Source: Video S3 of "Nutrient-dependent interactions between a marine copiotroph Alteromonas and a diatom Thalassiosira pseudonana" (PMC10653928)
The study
The authors grow the bacterium Alteromonas sp. strain L15 and the diatom Thalassiosira pseudonana (Tp) separately or together, under different nutrient conditions, and test how each affects the other.

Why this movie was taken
It is part of the short-term microscopy of single diatom cells. Left panel, labelled Tp+Z/100: diatoms without added L15, imaged under the same conditions as a control for laser damage or fluorescence quenching. Right panel, labelled Co+Z/100: diatoms with L15 added. Z/100 denotes 1% Zobell medium, an organic nutrient supplement (the methods for this assay state 0.1%). Green is fluorescein, made inside cells from fluorescein diacetate and expected to be retained by intact cells; red is chlorophyll; blue is DAPI, used to pre-stain L15 before it was added. Confocal, 60x objective, one picture about every 30 s, for 60 min. A bar at the lower right, marked 1 to 60 min, serves as the clock. Scale bar 10 µm.

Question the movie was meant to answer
Does the integrity of diatom cells differ with and without the bacteria over an hour, and if so, when and how?

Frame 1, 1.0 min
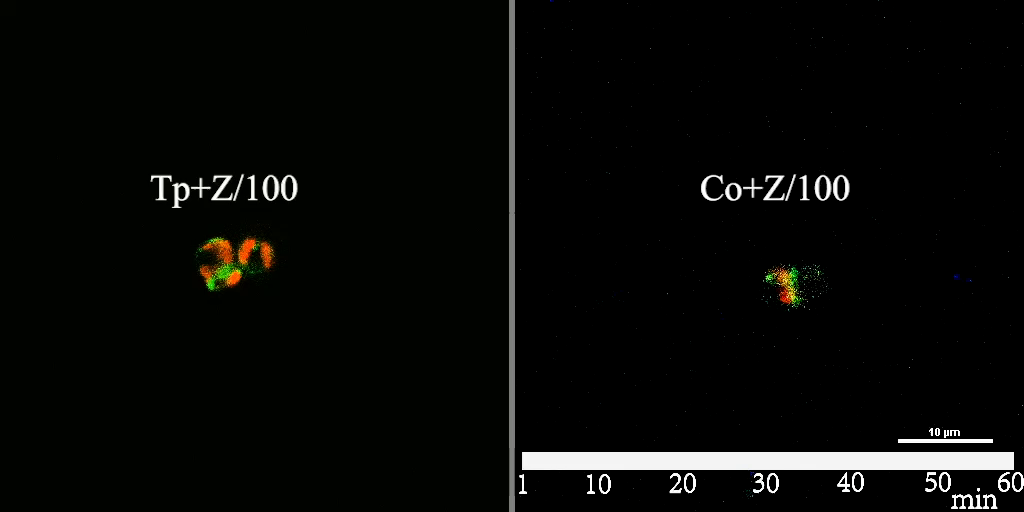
*Thalassiosira pseudonana* is a single-celled alga a few micrometres across, with a silica frustule around its plasma membrane and chloroplasts packed near the cell edge. Fluorescein diacetate diffuses in, esterases cleave it, and an intact membrane retains most of the charged fluorescein. Its signal therefore reports esterase activity plus membrane integrity, while chlorophyll reports the chloroplasts. *Alteromonas* are typically motile, fast-growing heterotrophs that secrete hydrolytic enzymes, so added organic nutrients could shift L15 from living off algal exudates to harming the alga. The test is whether diatoms near L15 lose fluorescein or chlorophyll that the laser-exposed controls keep.

At the start, both sets of diatoms hold fluorescein. The control cells, one larger and one smaller and touching, have sharply bounded chloroplasts with fluorescein in the cytoplasm between them. The diatom with L15 occupies a smaller area than the larger control cell and its signals are grainier and partly overlap, but per unit area both are about as strong as in that cell, and its fluorescein is stronger than in the smaller one. A faint speckled region adjoins it, perhaps a neighbouring cell or a part with little dye. The two recordings may be scaled differently, so each cell is best judged against its own start. Two small DAPI-stained bodies, probably L15, lie roughly 16 µm away; no stained bacterium visibly touches the diatom in this optical section.

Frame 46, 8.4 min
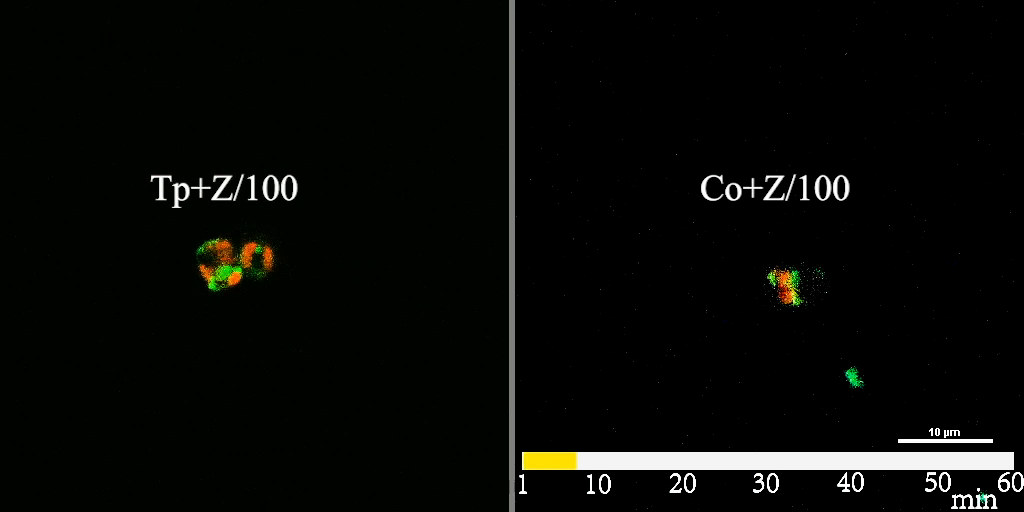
L15 is already around the diatom, but the diatom shows no clear response yet. From about 2 min a faint DAPI-stained body, probably L15, comes and goes at one place about 5.5 µm from the diatom, and one or two others keep reappearing about 16 µm away within a few micrometres of where the first pair lay. Such bacteria are probably loosely held or moving in and out of the section rather than passing through.

Between about 7.6 and 8.4 min a body 2-3 µm long enters the optical section, about 8 µm from the diatom's edge. Its size and its combined DAPI and fluorescein signals fit one L15 cell or a small clump. It could have swum, drifted or sunk into focus, so an approach is not shown. The fluorescein suggests bacterial esterases cleaved leftover fluorescein diacetate, so from here this signal is not exclusive to diatoms; a stained particle or spectral overlap is also possible. A similar body has appeared farther away.

The diatom with L15 keeps its fluorescein and chlorophyll in much the same arrangement, and the controls vary only within frame-to-frame flicker. So seven minutes of laser exposure, with organic supplement and L15 nearby, has not measurably breached either membrane.

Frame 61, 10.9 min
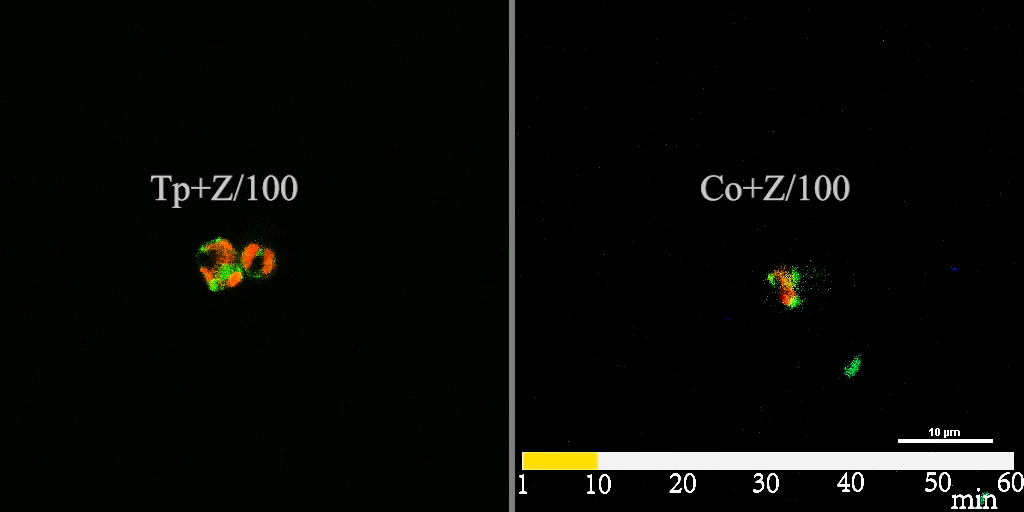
The presumed L15 nearest the diatom looks tethered rather than on its way in. Its long axis points a different way in almost every picture, yet it stays within roughly 1 µm of the same place, still about 8 µm from the diatom's edge. A free particle this size would be expected to diffuse several micrometres in 2.5 min, so one end is probably stuck to the glass or to exudate while the body pivots, driven by a flagellum or by Brownian motion. Thirty-second sampling cannot separate these. The faint DAPI-only specks persist too, about 5.5 and 16 µm from the diatom, perhaps other L15, but none touches it.

The diatom with L15 still holds fluorescein and chlorophyll. In the controls the chlorophyll signal dips by about a third near 10 min and recovers within a picture, while their fluorescein stays level; plastids would not lose and regain pigment that fast, so this is a recording flicker. No loss of integrity is detectable in either culture.

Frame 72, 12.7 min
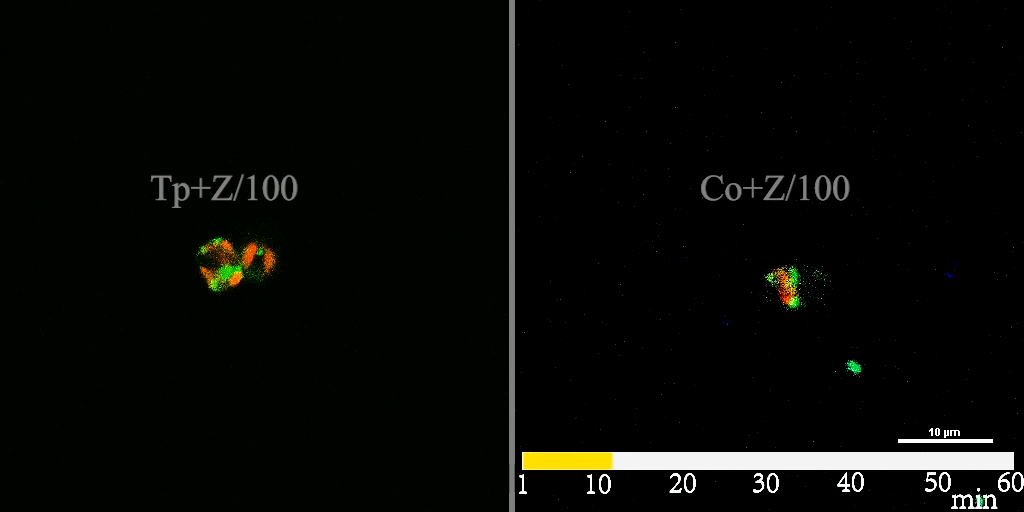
Neither culture shows a loss of membrane integrity, and L15 has not made visible contact. The diatom with L15 keeps fluorescein along its chloroplasts with no lasting fall in either signal. Any slow attack by secreted enzymes, if under way, has not yet opened the membrane enough to let dye out.

The smaller control cell keeps the arrangement it had at the start: two separate plastids along its sides with a spot of fluorescein between them, the normal look of cytoplasm squeezed between plastids. The neighbouring control cell still holds its bright cytoplasmic fluorescein.

The nearest presumed L15 keeps changing orientation within about 1 µm and ends up looking shorter, as a pivoting rod would when tilted out of the section, which supports tethering. Two DAPI specks, one only about 5 µm from the diatom, fade and return near their earlier positions, so these may also be L15 held in place, going in and out of focus.

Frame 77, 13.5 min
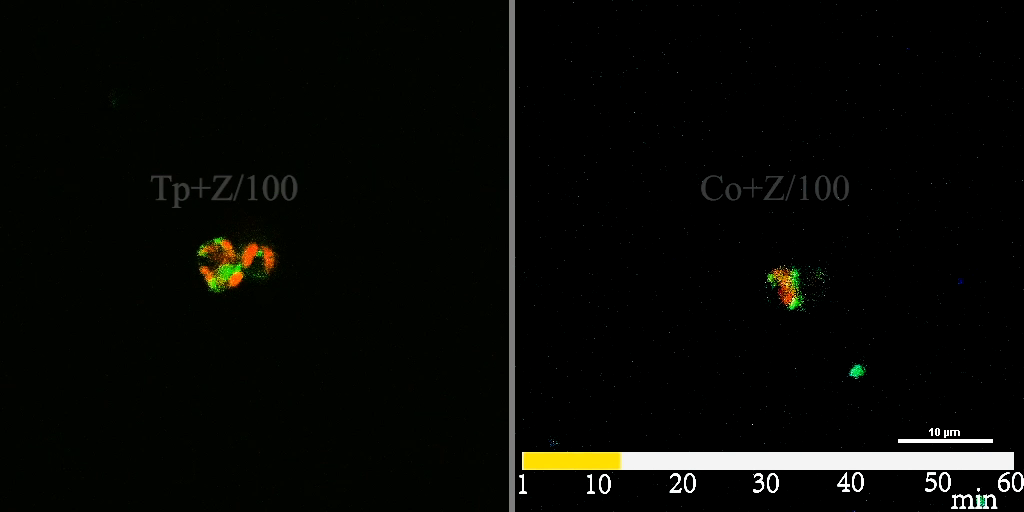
Neither culture shows a loss of membrane integrity over these 50 seconds, in which only a couple of new pictures were taken. The diatom with L15 keeps fluorescein along the side of its chloroplasts, and its small changes in grain are no larger than earlier flicker. In the smaller control cell, the gap between the two plastids becomes slightly shallower without closing, which fits a slight focus change or rotation.

The nearest presumed L15 now looks compact and sits about 0.6 µm from its last position, still some 8 µm from the diatom. That suits a tethered rod seen more nearly end-on, with no sign of approach.

The DAPI speck about 5 µm from the diatom is out of view in both pictures, as it has been for single pictures before, so leaving and defocus cannot be told apart yet. The farther one jumps by 1-1.5 µm between pictures but stays about 16 µm away, as a loosely attached bacterium would.

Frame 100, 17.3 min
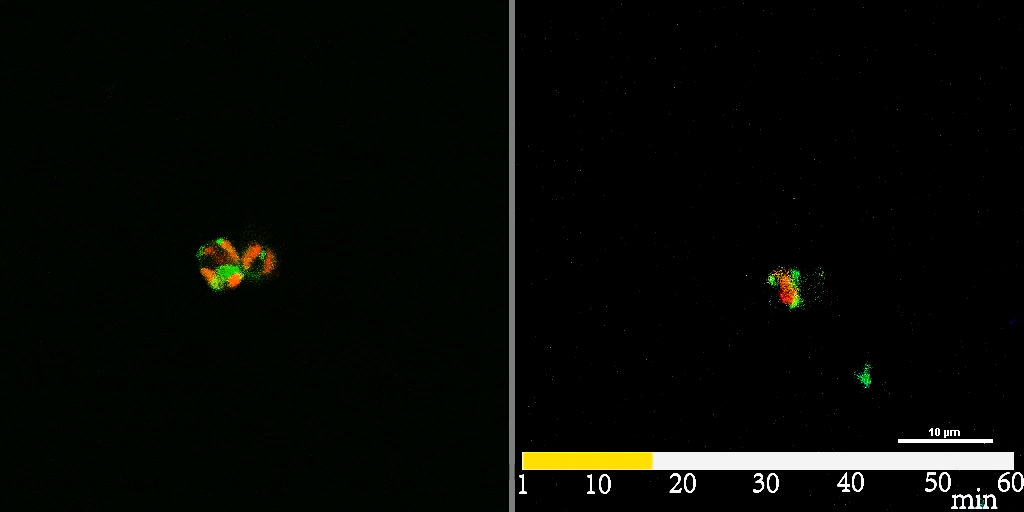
The diatom with L15 is still intact, though its fluorescein may be starting to thin. The strip of dye along its chloroplasts is patchier, concentrated at the two ends, and the lower chloroplast looks more purely chlorophyll-bearing from about 15.5 min. The whole cell's fluorescein is about a tenth below its highest level near 13 min but still at its starting level, so this could be flicker or a slight plastid shift; a real leak should continue.

The nearest presumed L15 is now held more loosely: it wanders over nearly 2 µm, including a step of about 1.5 µm in half a minute, while staying about 8-9 µm from the diatom. Its ragged, sometimes forked outline could be a small clump or a rod moving during the scan. The DAPI speck about 5 µm from the diatom returns to its old place at 15-16.5 min, which suggests a bacterium held there, while other specks appear in new places farther off, as drifting or swimming cells would.

In the controls, the smaller cell keeps its two plastids around a spot of fluorescein, and both cells keep their dye.

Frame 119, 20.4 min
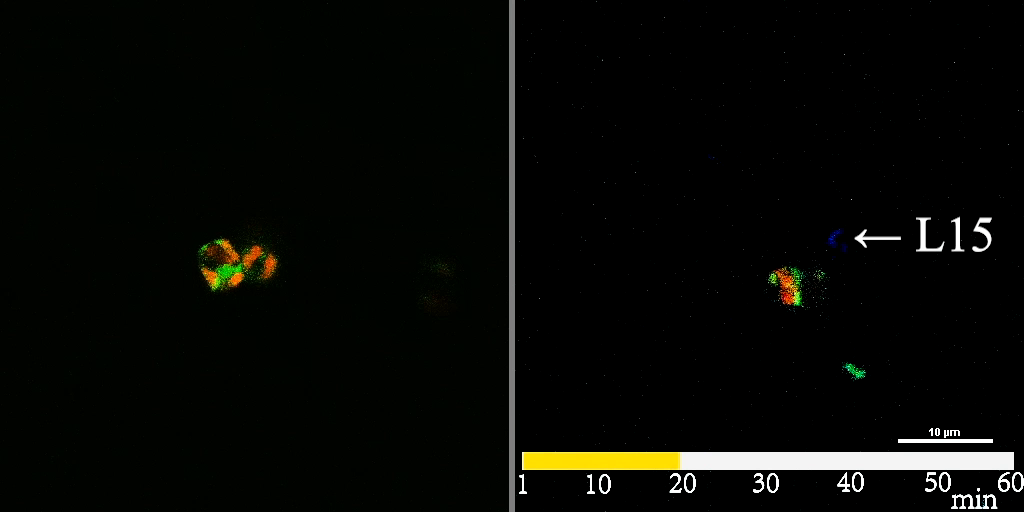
A DAPI-stained L15 now moves toward the diatom, the first directional approach in this movie, but has not reached it. Appearing at 19.4 min, it advances about 1.5 µm in half a minute and then only about 0.4 µm, closing from roughly 5 to 3 µm from the faint speckled region beside the chloroplasts. Chemotaxis toward diatom exudates could guide it, but diffusion or drift could equally give this short, slow track.

The labelled L15 shows no clear fluorescein, so calling the fluorescein-bearing body L15 is less secure: it may be a bacterium that took up dye or another particle. It pivots nearly in place, then shifts about 1.3 µm toward the diatom after 19.4 min.

The diatom's fluorescein keeps edging down: it is about a tenth lower than at 17.3 min and nearly a fifth below its highest level near 13 min, while chlorophyll is unchanged. It still holds more than nine tenths of its starting dye, so the fall is close to flicker, but a slow loss may have begun. The controls stay intact with level fluorescein; a dim body with traces of both signals, probably another diatom drifting near focus, appears apart from them.

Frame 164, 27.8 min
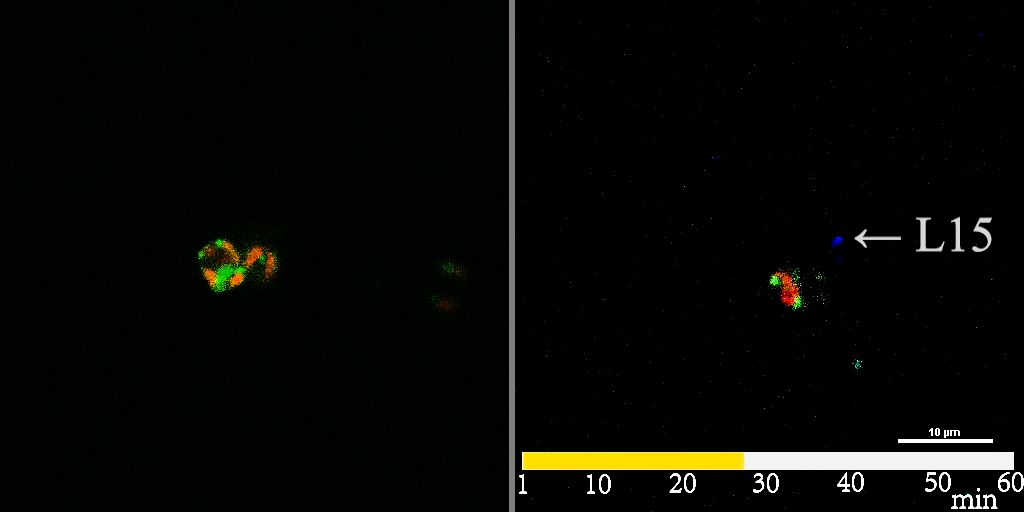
The diatom with L15 is now losing fluorescein. Its total changes little until 25.8 min and then falls by about a quarter in two minutes, ending some 30% below its start. Chlorophyll in the same cell is unchanged, the labelled L15 keeps its DAPI signal, and the control diatoms keep their dye, so focus, illumination or general quenching is unlikely; a membrane beginning to leak, or acidification, would fit. The dye thins most in the strip beside the chloroplasts and over them, while patches at both ends stay bright, so the cell is not emptied at once.

The labelled L15 has stopped approaching and stays close without touching. For over seven minutes it remains within about 1 µm of one spot, some 3 µm from the speckled region, and becomes more compact. A free bacterium would normally wander farther, so it is probably attached to the glass or to exudate, which weakens the case for chemotaxis. A fainter DAPI speck comes and goes on its diatom-facing side, perhaps a second bacterium.

The separate fluorescein-bearing body fades abruptly near 26 min, from leaving focus or losing dye. A small fluorescein-bearing particle also appears briefly among the controls, so such bodies need not be L15. The controls' dim neighbour shows both signals more clearly, probably as it comes nearer to focus.

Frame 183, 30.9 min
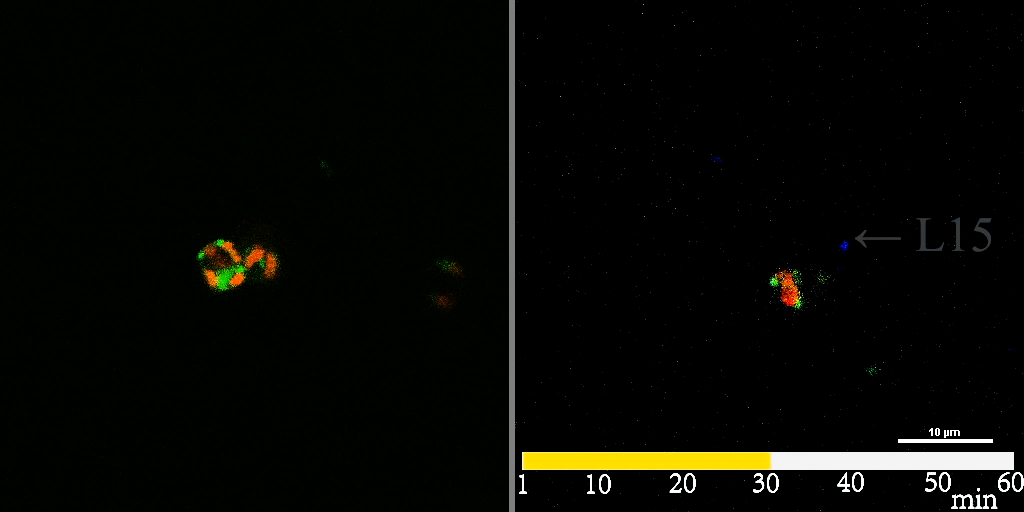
The diatom with L15 does not recover its fluorescein: halfway through the hour it holds roughly two thirds of its starting dye, with chlorophyll unchanged and the controls level. The loss pauses rather than reverses, as a patch near the upper chloroplast brightens at 28.8-30.4 min and then dims. Dye thins over the chloroplasts and gathers in rounded pockets about 1 µm across at both ends. These could be cytoplasm left between plastids or small membrane-bound blebs, and a partial leak would leave such pockets for last. The faint speckled region beside the cell also shrinks, losing most of its lower part after 28.8 min; if it is a neighbouring cell, it may be losing residual dye or tilting out of focus.

The labelled L15 stays single and compact, changing orientation and ending about 1 µm from its starting place, slightly farther from the diatom. This suits loose attachment better than pursuit, and visible contact is not involved so far. A fainter DAPI speck, some 14 µm from the diatom, also holds its position.

The separate fluorescein-bearing body shifts about 1.6 µm and loses its DAPI signal faster than its fluorescein, so defocus alone is less likely; DAPI bleaching could contribute. Its identity as L15 remains unproven. The controls keep both signals.

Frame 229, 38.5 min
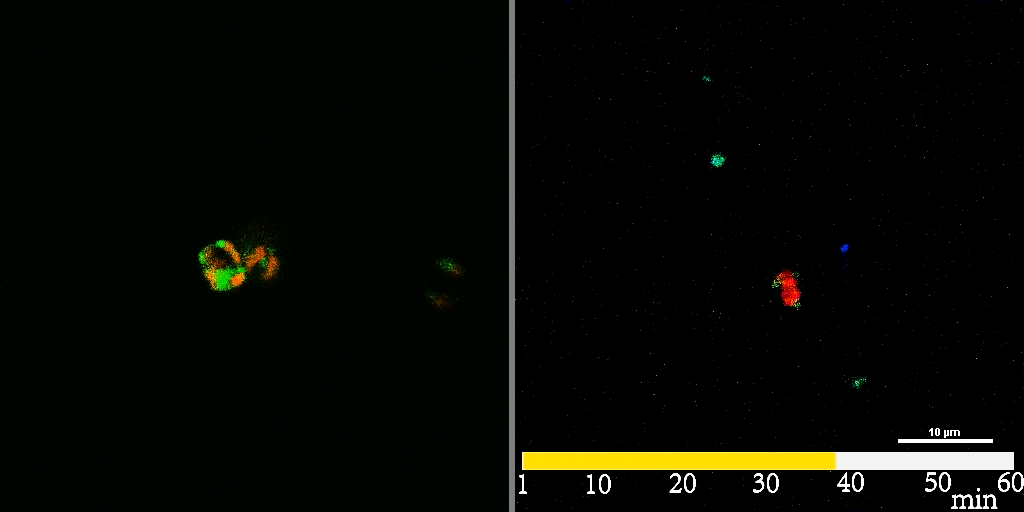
The diatom with L15 loses most of its remaining fluorescein, falling from about two thirds to under a quarter of its starting dye, with half gone near 34 min. The end patch facing away from the speckled region rounds up to about 1.3 µm and collapses in a single half-minute step between 34.2 and 34.7 min, taking about a seventh of the starting dye with it. So sudden a loss in one spot suggests a bleb or pocket that burst. The patch by the upper chloroplast dwindles gradually, and the lower one persists past 37 min before fading, leaving a thin, broken rim. Total chlorophyll stays constant, so defocus is unlikely, and the controls keep bright fluorescein, which argues against general laser damage or quenching. A membrane leak is the best reading, though acidification would also dim fluorescein. The faint region beside it has vanished too.

The labelled L15 stays about 6 µm from the chloroplasts. Another DAPI speck shows about 2 µm from the diatom in one picture, at 36.2 min, after the patch collapsed. Visible contact is not seen, but unstained or out-of-section bacteria could touch the cell; a secreted enzyme or toxin is also possible.

The DAPI speck about 14 µm away gains fluorescein from about 35 min, becoming bright. It could be L15 hydrolysing leftover dye or a clump entering focus; uptake of leaked dye is less likely, because the labelled L15 gains none.

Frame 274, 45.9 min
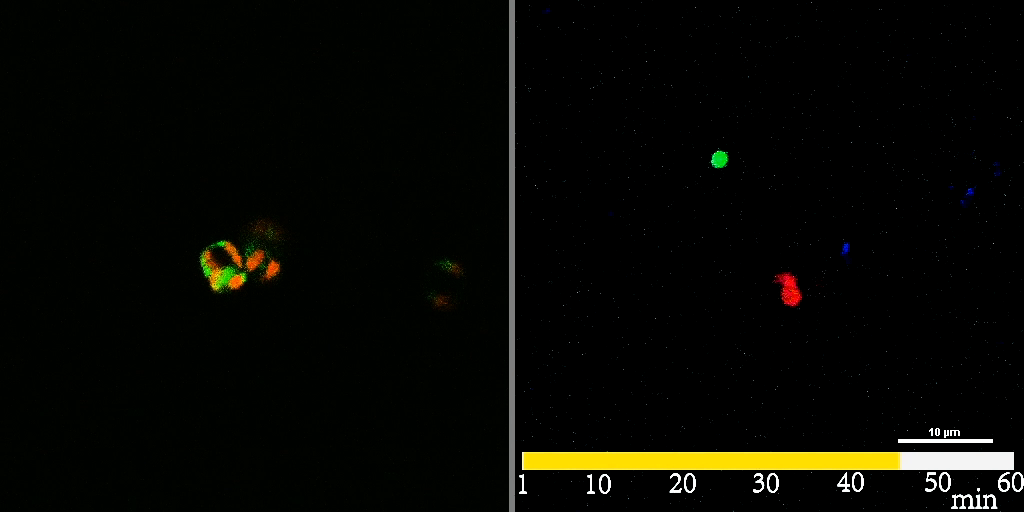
The diatom with L15 has now lost all detectable fluorescein. Its broken rim thins through 39.8 min, leaves only traces at 41-42 min and is gone by about 43 min, with no recovery; what remains is a constant trace over the plastids, probably chlorophyll bleed-through. Strong chlorophyll shows that the plastids remain and the cell is still in focus, so the plasma membrane has probably become leaky without wholesale breakdown of the cell. Acidification is still possible.

Laser damage or quenching is less likely: the larger control cell keeps bright fluorescein, another diatom rises into focus beside the smaller one with both signals, and the body about 14 µm from the affected diatom brightens in the same field. That body becomes round and just over 2 µm wide; its DAPI signal stays about level while its fluorescein more than doubles and comes to dominate. Esterases there may still be releasing dye. A stained bacterium, a clump or another vesicle would fit, so its identity as L15 is open.

The labelled L15 stays about 6 µm from the chloroplasts, without visible contact. Secreted factors could act at that distance, but one cell cannot establish the cause.

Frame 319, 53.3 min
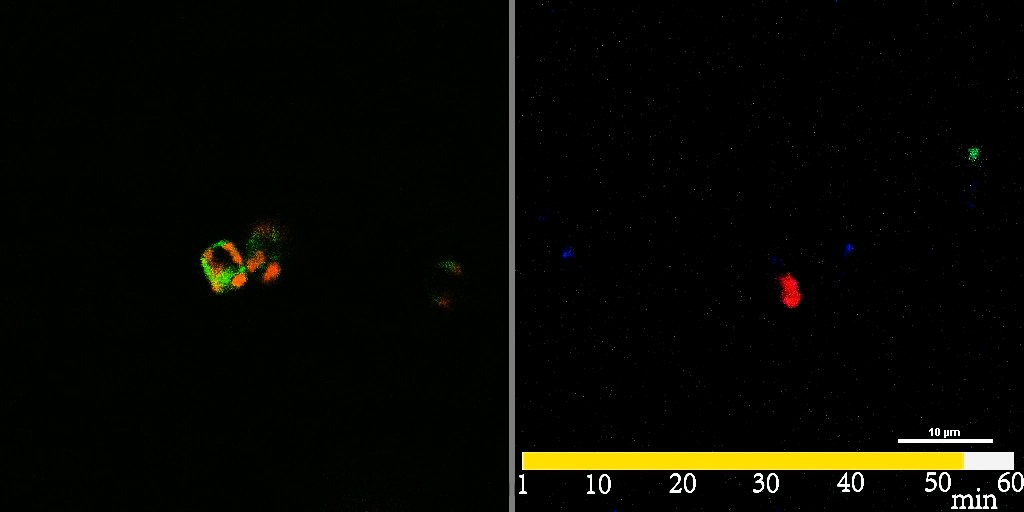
The diatom with L15 stays without fluorescein while its chlorophyll remains strong, so the loss completed by about 43 min has lasted ten minutes. The plastids keep their pigment and hold together, with only a slight reshaping of the upper one. This fits a cell that has become leaky or lost its esterase activity without being broken down.

Faint DAPI-stained material, probably L15, appears near the upper chloroplast at about 51 min and from 51.5 min lies mostly within 1 µm of it, close enough to be at the cell surface, while the labelled bacterium holds its place. This is the closest L15 has come, but it arrives after the dye was lost, so it cannot be shown to have caused it; it might be drawn to leaking contents or simply drifting. In another *Alteromonas* strain, bacteria gather around diatom debris after the diatoms die (PMC13059764).

The bright round body disappears between one picture and the next near 46 min, by bursting or leaving focus. Another body, far from the diatom and near DAPI-stained material, gains fluorescein until about 52 min, perhaps by hydrolysing leftover dye or entering focus.

The controls still retain both signals, and the diatom beside the smaller one shows both more strongly as it comes into focus, so laser exposure alone remains an unlikely cause.

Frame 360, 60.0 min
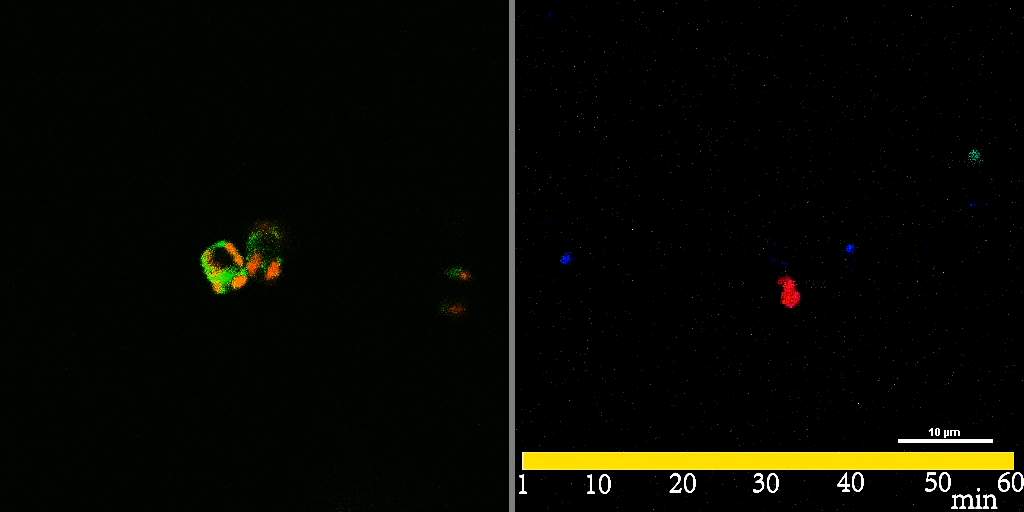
The diatom with L15 ends the hour with no detectable fluorescein but with its chlorophyll, about 17 min after the dye was lost, so the change has not reversed within the movie. The upper plastid recedes, and the chlorophyll-bearing outline is now about 15-20% smaller than near 25 min, while its total signal stays nearly constant until a small drop in the last pictures. The plastids are probably contracting in a damaged cell, though a slow tilt could contribute; the pigment has not dispersed. Membrane failure apparently comes well before any pigment breakdown, so chlorophyll alone would miss it.

The labelled L15 stays in place about 6 µm away, but fainter DAPI material lingers mostly within 1 µm of the upper plastid, probably at the cell surface; a true bond to the wall cannot be resolved. The DAPI signal over the plastids also rises slightly, perhaps from leftover stain entering a leaky cell. The distant fluorescein-bearing body dims by 60 min and shows some DAPI signal, consistent with L15 but not proof.

The controls dip at 58.8 min and recover, still holding fluorescein after an hour. Laser exposure or supplement alone is therefore an unlikely cause. The main loss, from about 26 to 43 min, fits an L15 effect, but this is one diatom.

